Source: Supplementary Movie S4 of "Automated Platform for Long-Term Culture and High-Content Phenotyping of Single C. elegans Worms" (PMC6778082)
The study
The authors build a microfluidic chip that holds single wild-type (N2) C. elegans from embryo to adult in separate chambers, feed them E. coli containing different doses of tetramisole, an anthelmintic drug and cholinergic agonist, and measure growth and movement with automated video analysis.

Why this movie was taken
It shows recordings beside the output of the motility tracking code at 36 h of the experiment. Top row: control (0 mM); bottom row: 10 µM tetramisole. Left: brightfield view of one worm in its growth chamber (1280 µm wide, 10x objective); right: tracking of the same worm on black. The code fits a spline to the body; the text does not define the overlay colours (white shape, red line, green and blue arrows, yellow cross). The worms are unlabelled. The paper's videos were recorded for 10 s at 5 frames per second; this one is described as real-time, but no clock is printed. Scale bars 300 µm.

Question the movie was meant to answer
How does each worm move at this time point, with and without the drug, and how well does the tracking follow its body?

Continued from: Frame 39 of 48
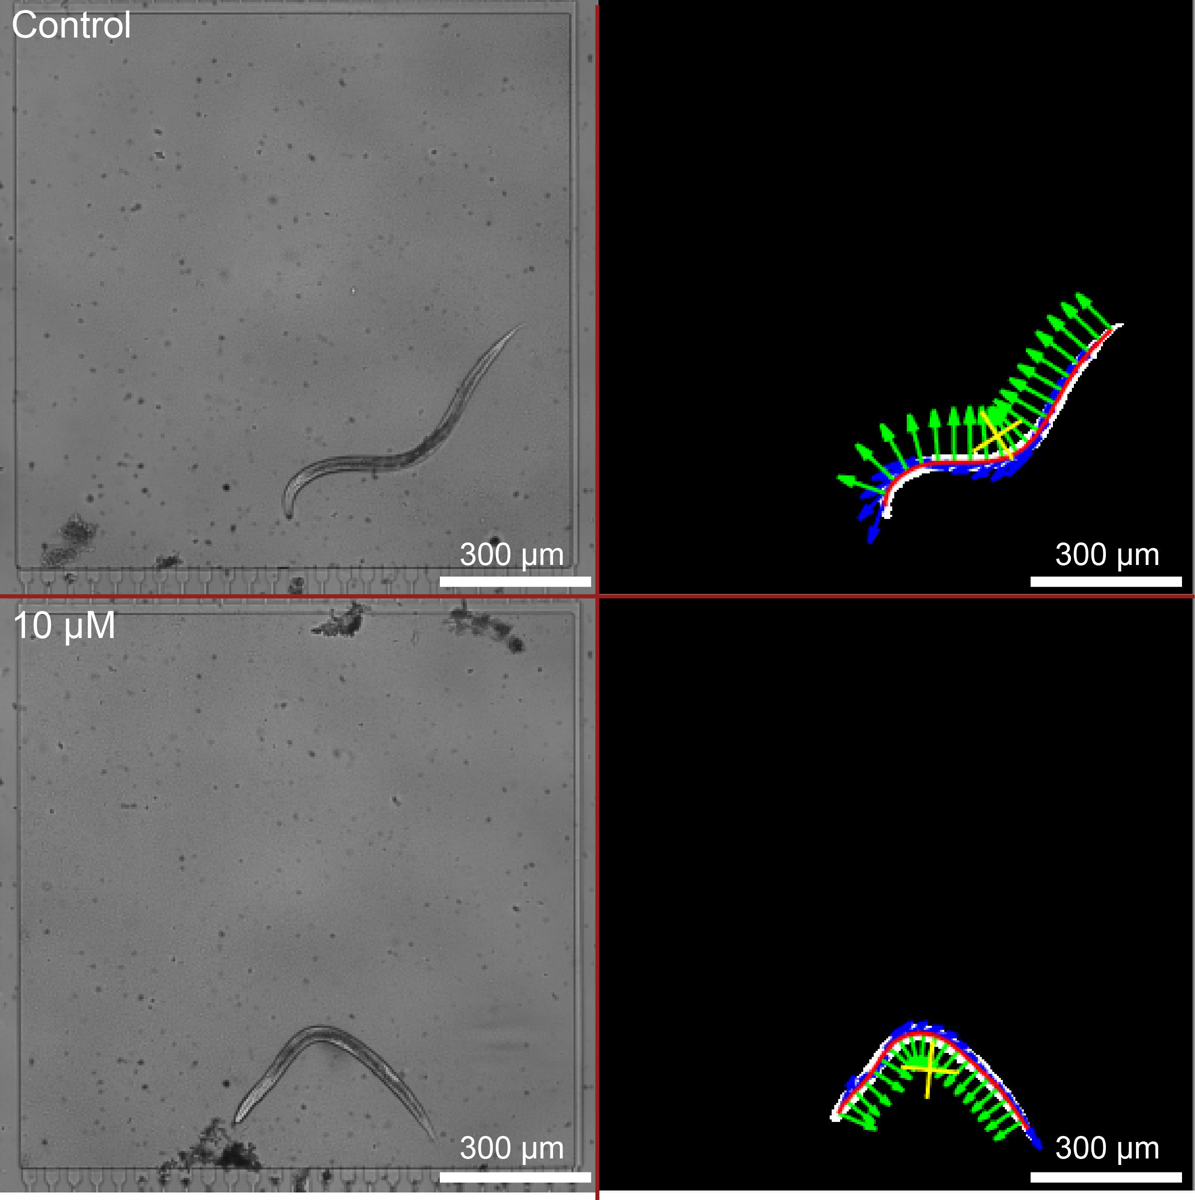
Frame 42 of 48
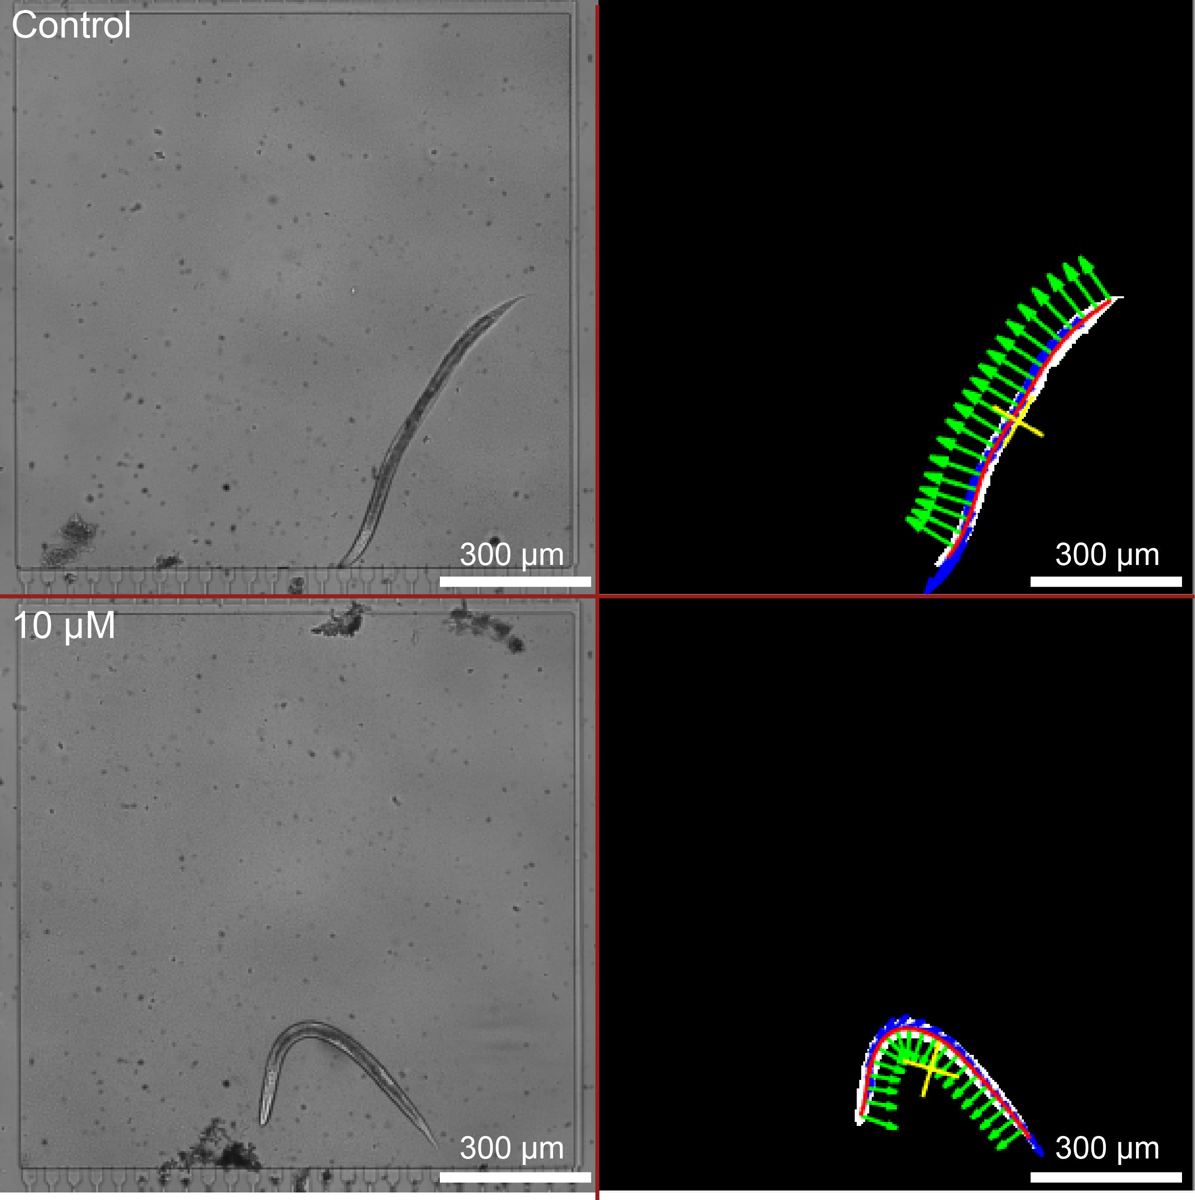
The control larva carries one bend through its body while the head prepares the opposite one. The anterior muscles already shortening tighten the head hook, then peak curvature moves from about 80 to 170 µm behind the head tip. In the last sample the trunk opens almost straight, with a shallow remnant of that bend near the tail and a slight counter-curve at the head. This looks like the crossover of a half-cycle rather than muscle relaxation, because the tail swings nearly 200 µm in that step. The head is back at the wall and the body centre shifts only about 50 µm, so the slight forward progress I suggested is not sustained. In the hooked sample the spline leaves out about 90 µm of the tail.

The treated larva pauses, then bends its head another 55 µm inward over two samples. The arch also tightens and its crest begins to shift headward, by some 15 µm along the body, so inner-side anterior muscles are probably shortening beyond the head itself. Until now the arch had drifted tailward or held still, so this is its first clear movement the other way, but the tail has moved only slightly.

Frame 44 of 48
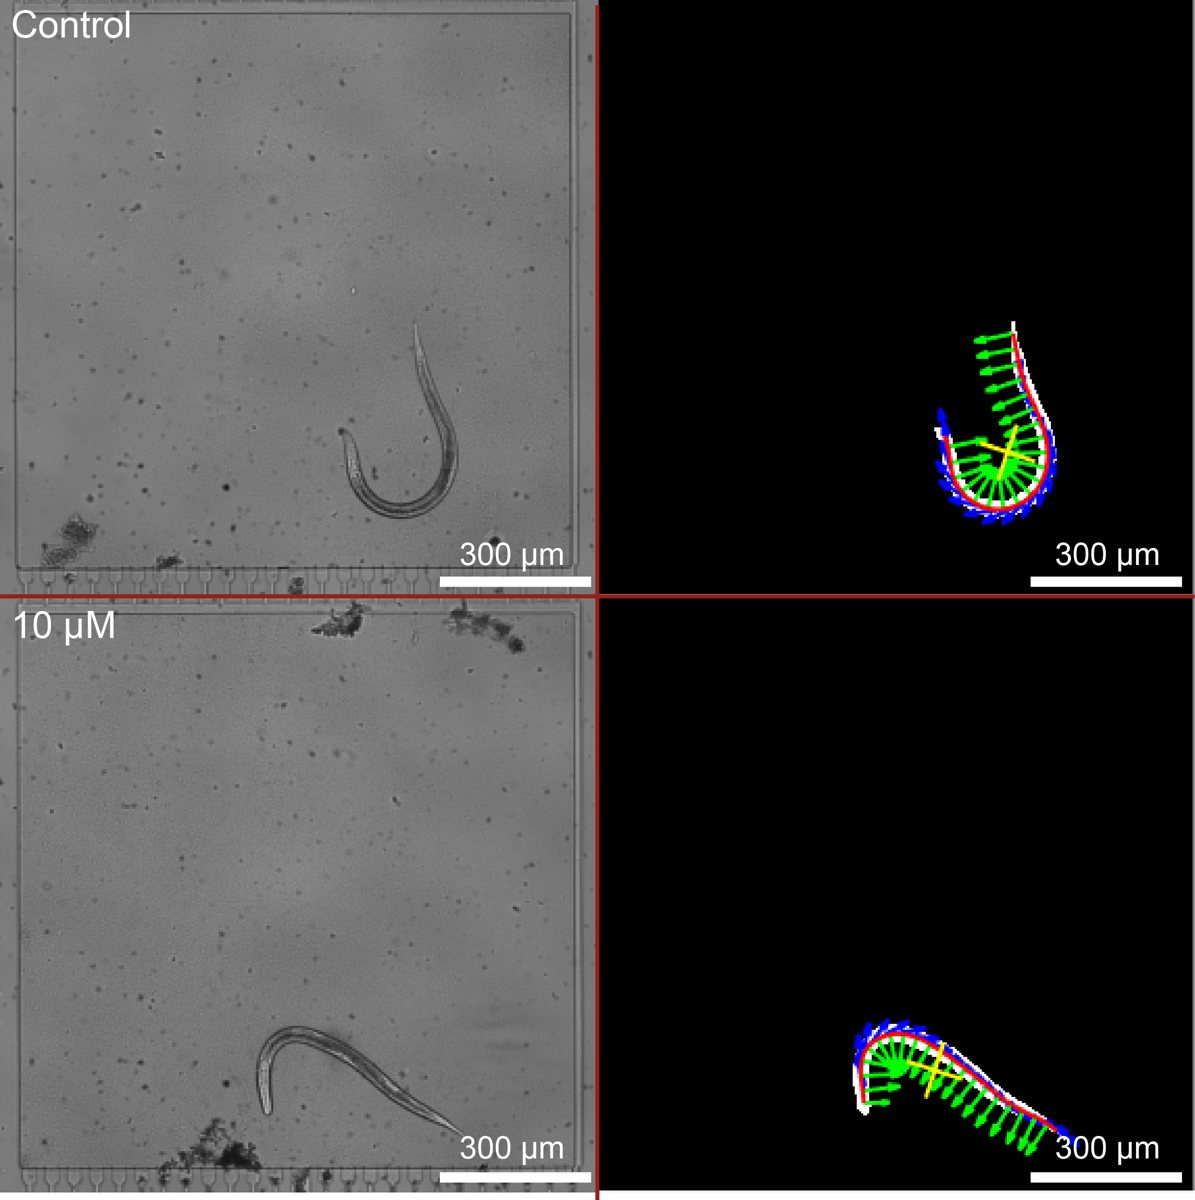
The control larva turns the slight counter-curve in its head into the main bend on the opposite side. Its newly contracted muscles draw the head about 200 µm off the wall in one sample. The same bend then deepens into a U with its peak nearer midbody, while a trace of the old bend survives at the tail. This confirms the nearly straight posture as a crossover in the beat. The body centre shifts only about 70 µm, so most of the stroke goes into reshaping and turning the body.

The treated larva now changes shape along its trunk. Its tail reaches outward by roughly 50 µm in two similar steps, a shallow opposite bend returns near the tail, and the arch crest moves some 65 µm closer to the head along the body. The headward shift continues from the last interval, opposite to the earlier slow wave, and could be a backward creep, or posterior muscle relaxing as the anterior bend tightens. No swimming-rate beat appears.

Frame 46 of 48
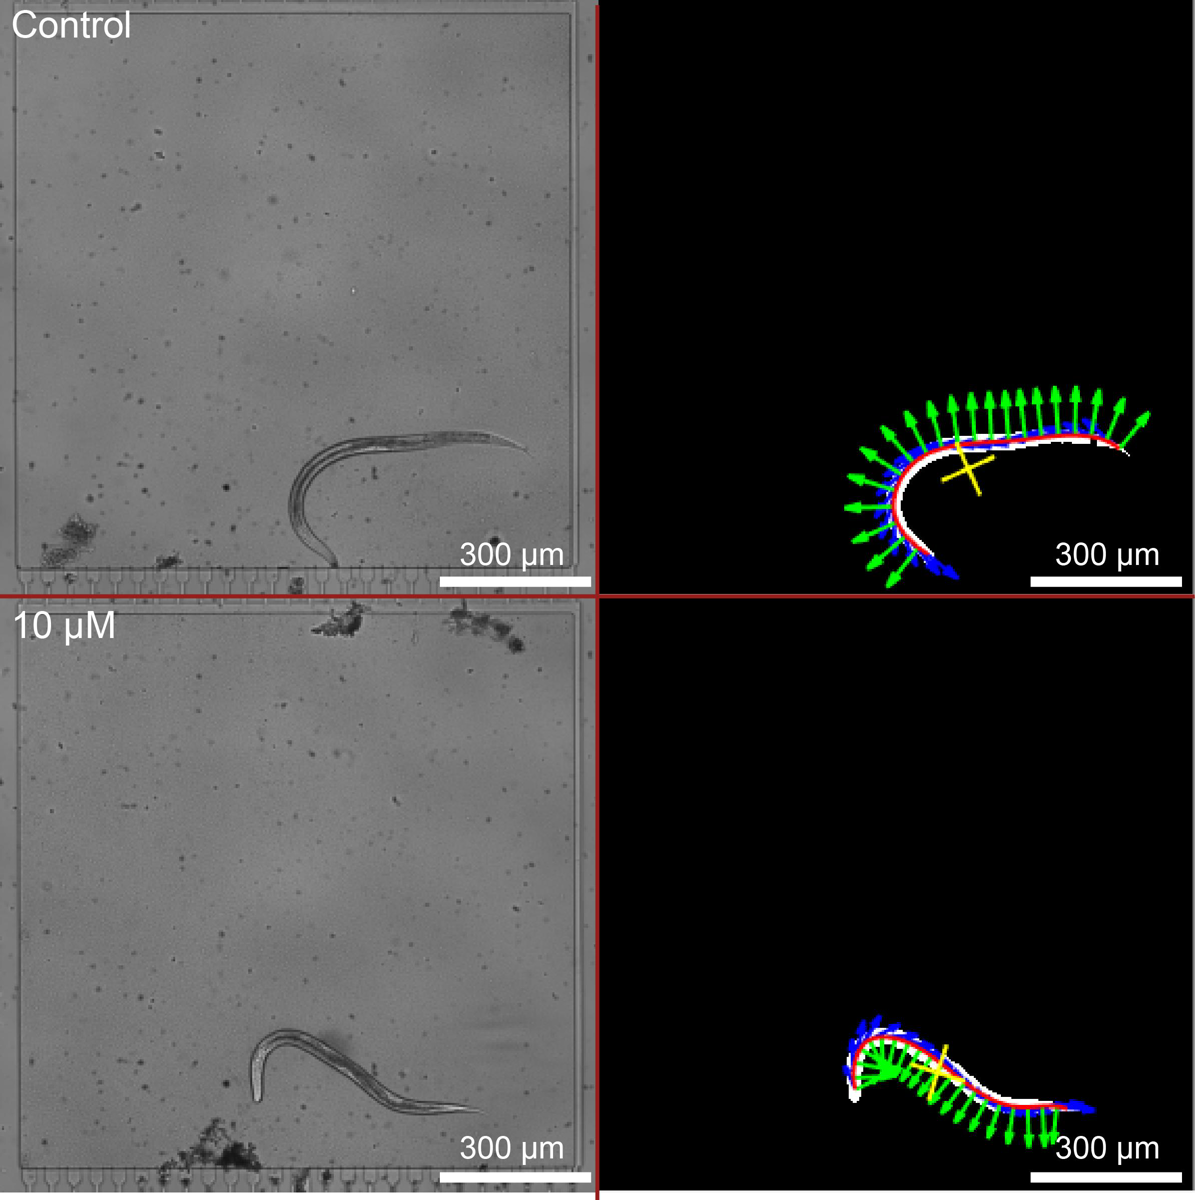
The control larva sends its U-bend to the rear while the head starts the opposite one. The bend's peak moves from about 215 to 370 µm behind the head, forming an S. One sample later the new anterior bend dominates, the old one has nearly vanished and the tail has swept roughly 280 µm, as expected if segments are recruited in head-to-tail order. The head last began a bend to this side seven samples ago, so the cycle has slowed to about 1.4 s. The body centre drifts about 80 µm, mostly headward, before the head meets the chamber wall. Tracking arrows keep to one body side throughout.

The treated larva now probably creeps backward. Over two steps its tail extends about 65 µm, its head retracts some 35 µm toward the arch, and the arch lies another 30 µm nearer the head along the body. The posterior counter-bend deepens, which relaxation alone would not produce, so trunk muscles can still bend both ways. In other work, A-type motor neurons drive such tail-to-head waves (PMC5780044). With the slow head-to-tail wave seen earlier, this argues against continuous quiescence, but cannot show that tetramisole caused the slowness.

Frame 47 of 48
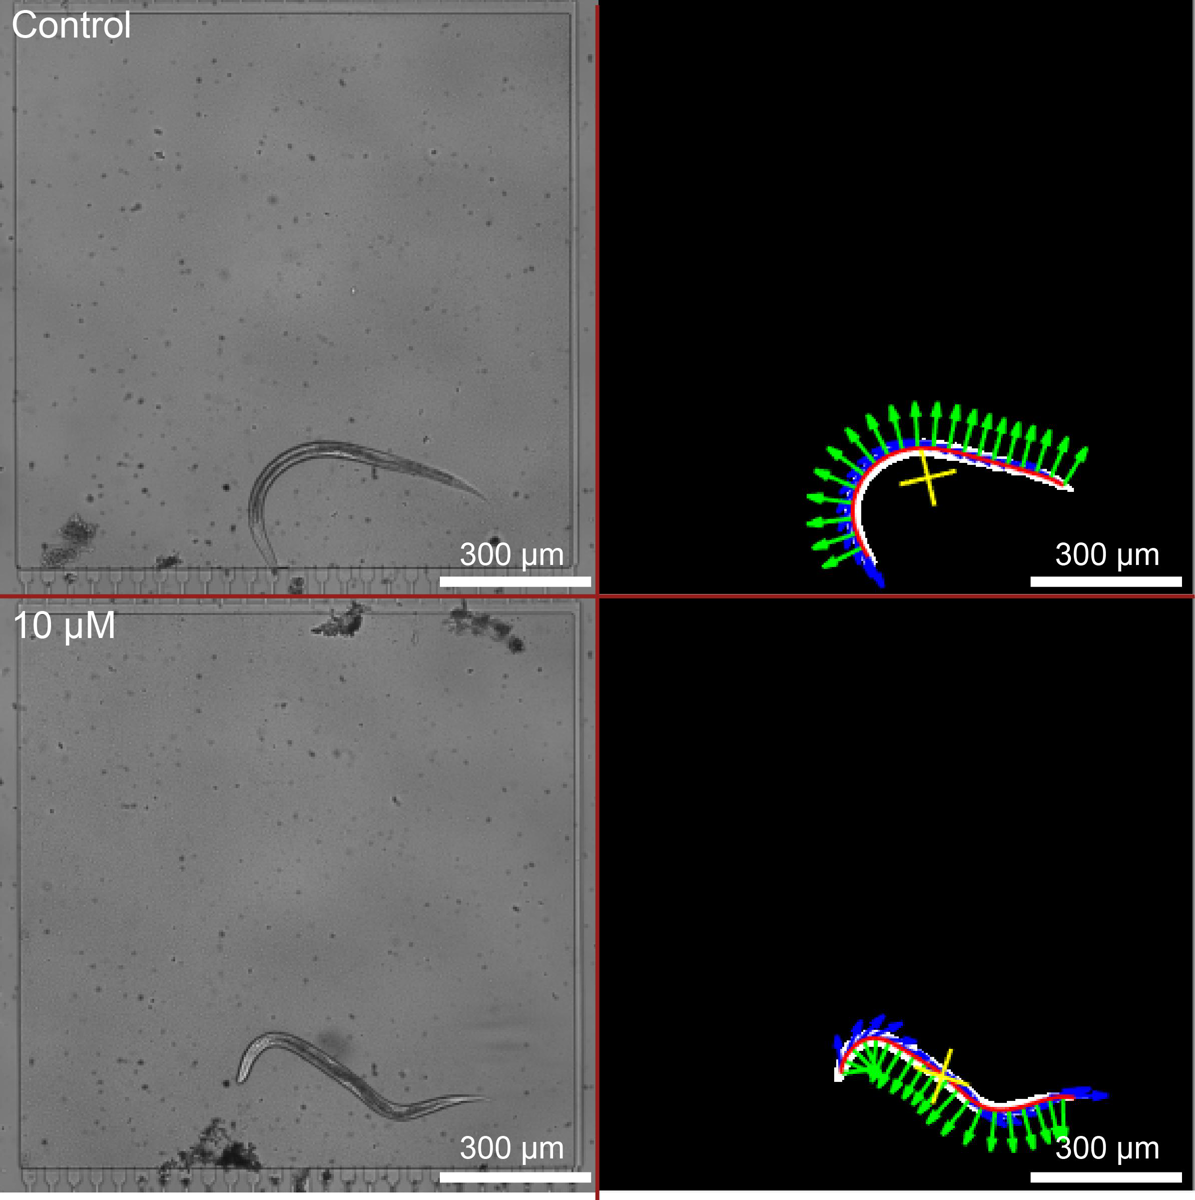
The control larva carries its new anterior bend into a broad C. The same side stays contracted while its peak spreads backward by some 30–50 µm, so the next segments are probably being recruited without a reversal. The head slides about 120 µm along the wall and the body centre shifts roughly 80 µm. This stroke moves the animal more than most, but largely sideways for the pinned head.

The treated larva now moves both bends toward its head together: the arch and the posterior counter-bend each shift roughly 25 µm along the body, and the counter-bend deepens. Coordinated displacement of opposite bends supports a tail-to-head wave better than posterior relaxation. With the bends about 300 µm apart, a cycle at this pace would take very roughly 4–5 s, several times slower than the control. Because the body centre hardly moves in this step and the head swings outward rather than retracting, my "creeps backward" should be a reversed wave with little net travel so far. Slow reversal is also normal behaviour, so tetramisole is not proved responsible.

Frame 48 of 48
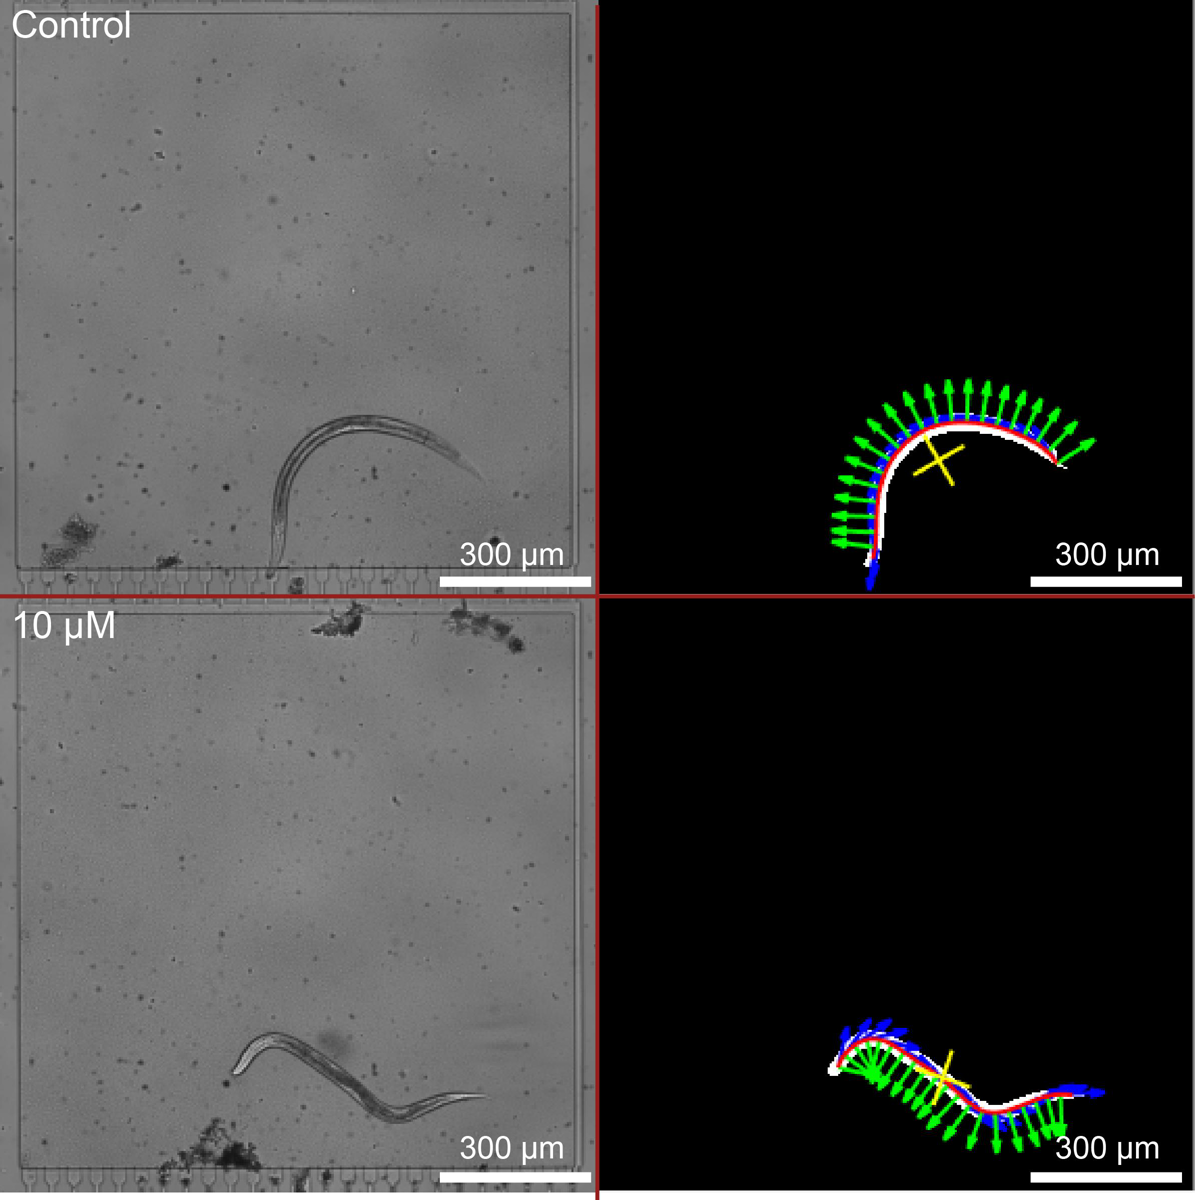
The control larva ends the movie partway through a half-cycle, with the same bend still moving toward its tail. The muscles behind its head have released, leaving the anterior part nearly straight against the wall. The posterior half, straight one sample ago, now curves into the same C, as expected if segments are recruited in turn. The head tip stays put while the trunk swings around it and the body centre moves about 40 µm away from the wall, so this stroke mostly pivots the body. The spline stops about 45 µm short of the blurred tail.

The treated larva swings its head outward by another 20 µm. Its posterior counter-bend shifts only about 10–15 µm headward, while the arch and body centre barely move. The reversed wave has slowed, making my 4–5 s cycle estimate unreliable. Its muscles can bend both ways and it has passed slow waves in both directions, so it is not paralysed, but it showed no swimming beat in these samples. One worm per condition cannot show that tetramisole is the cause.

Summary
Each larva swims by contracting body-wall muscle on one side while relaxing the other. Cholinergic and GABAergic motor neurons are known to drive this alternation, and proprioception helps pass each bend along. Times assume 0.2 s per frame.

The control beat throughout the roughly 9.4 s. After about a second of slower bends, its main bend reversed almost every sample until about 4 s, suggesting a cycle near 0.4 s, though sampling this sparse is ambiguous. From about 5 to 6.6 s, bends could be followed from head to tail over roughly 0.8 s cycles, and after about 7 s a cycle took some 1.4 s. The head repeatedly met the chamber wall, so vigorous strokes mostly reshaped and turned the body.

The treated larva held an S posture for 2 s, then passed one very slow wave from head to tail. From about 2 to 5.2 s the rear edge of its anterior arch moved some 115 µm tailward along the body (about 35 µm/s), the posterior counter-bend ran out at the tail and a new opposite bend formed in the head. The wave stalled, the head swung inward after 7.2 s, and from about 8 s the arch and a new posterior counter-bend shifted headward, a slow reversed wave that was fading at the end. Neither wave carried the body far.

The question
The movie answers the movement question clearly for these two worms, but only partly for the drug. The control swims continuously with large alternating bends (wave travel is best seen in frames 26–34 and 43–46). The treated larva shows no swimming beat, yet is not paralysed: a slow forward wave crosses its trunk (frames 11–27) and a slow reversed one follows (frames 41–48). With one worm per condition, quiescence or individual variation could explain the difference.

Tracking follows the line of both bodies well, even in tight folds (frame 20), but it can drop a large piece of an end: about 110 µm of the control's tail in frame 6, 80 µm of its head in frame 10 and 90 µm of its tail in frame 40. The control's direction arrows switch from the tail end to the head end at frame 11 and stay there, probably a head–tail error.

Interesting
First, the treated larva's wave was not blocked but slowed: its bends moved at tens of µm/s along the body, while a control bend covers roughly 150–200 µm in one 0.2 s sample. Tetramisole may slow the alternation of trunk muscle, or put the animal in a sluggish state. These need not be separate, because high cholinergic signalling promotes quiescence in liquid in other work (PMC2834598). I am confident of the slow wave but not its cause. Calcium imaging of head and trunk muscle across doses, with a levamisole-receptor mutant such as *unc-29*, would test this.

Second, the treated larva's two opposite bends moved headward together near the end, faster than its forward wave had travelled. In other work A-type motor neurons drive backward waves and B-type neurons forward ones (PMC5780044), so the two circuits may differ in how far the drug affects them, or the animal may simply be ending a pause. I am fairly sure of the reversed wave, which lasted only about a second. Longer recordings and imaging A-type and B-type motor neurons could separate these.

Third, the control's apparent cycle ranged from 0.4 to about 1.4 s and sometimes skipped a reversal. Wall contact could alter proprioceptive feedback, but undersampling could produce the fastest values. I am fairly sure of the late slowing, because single bends can be followed there, and unsure of the early rate. Recording at 30 frames per second or more, near and away from walls, would settle it.

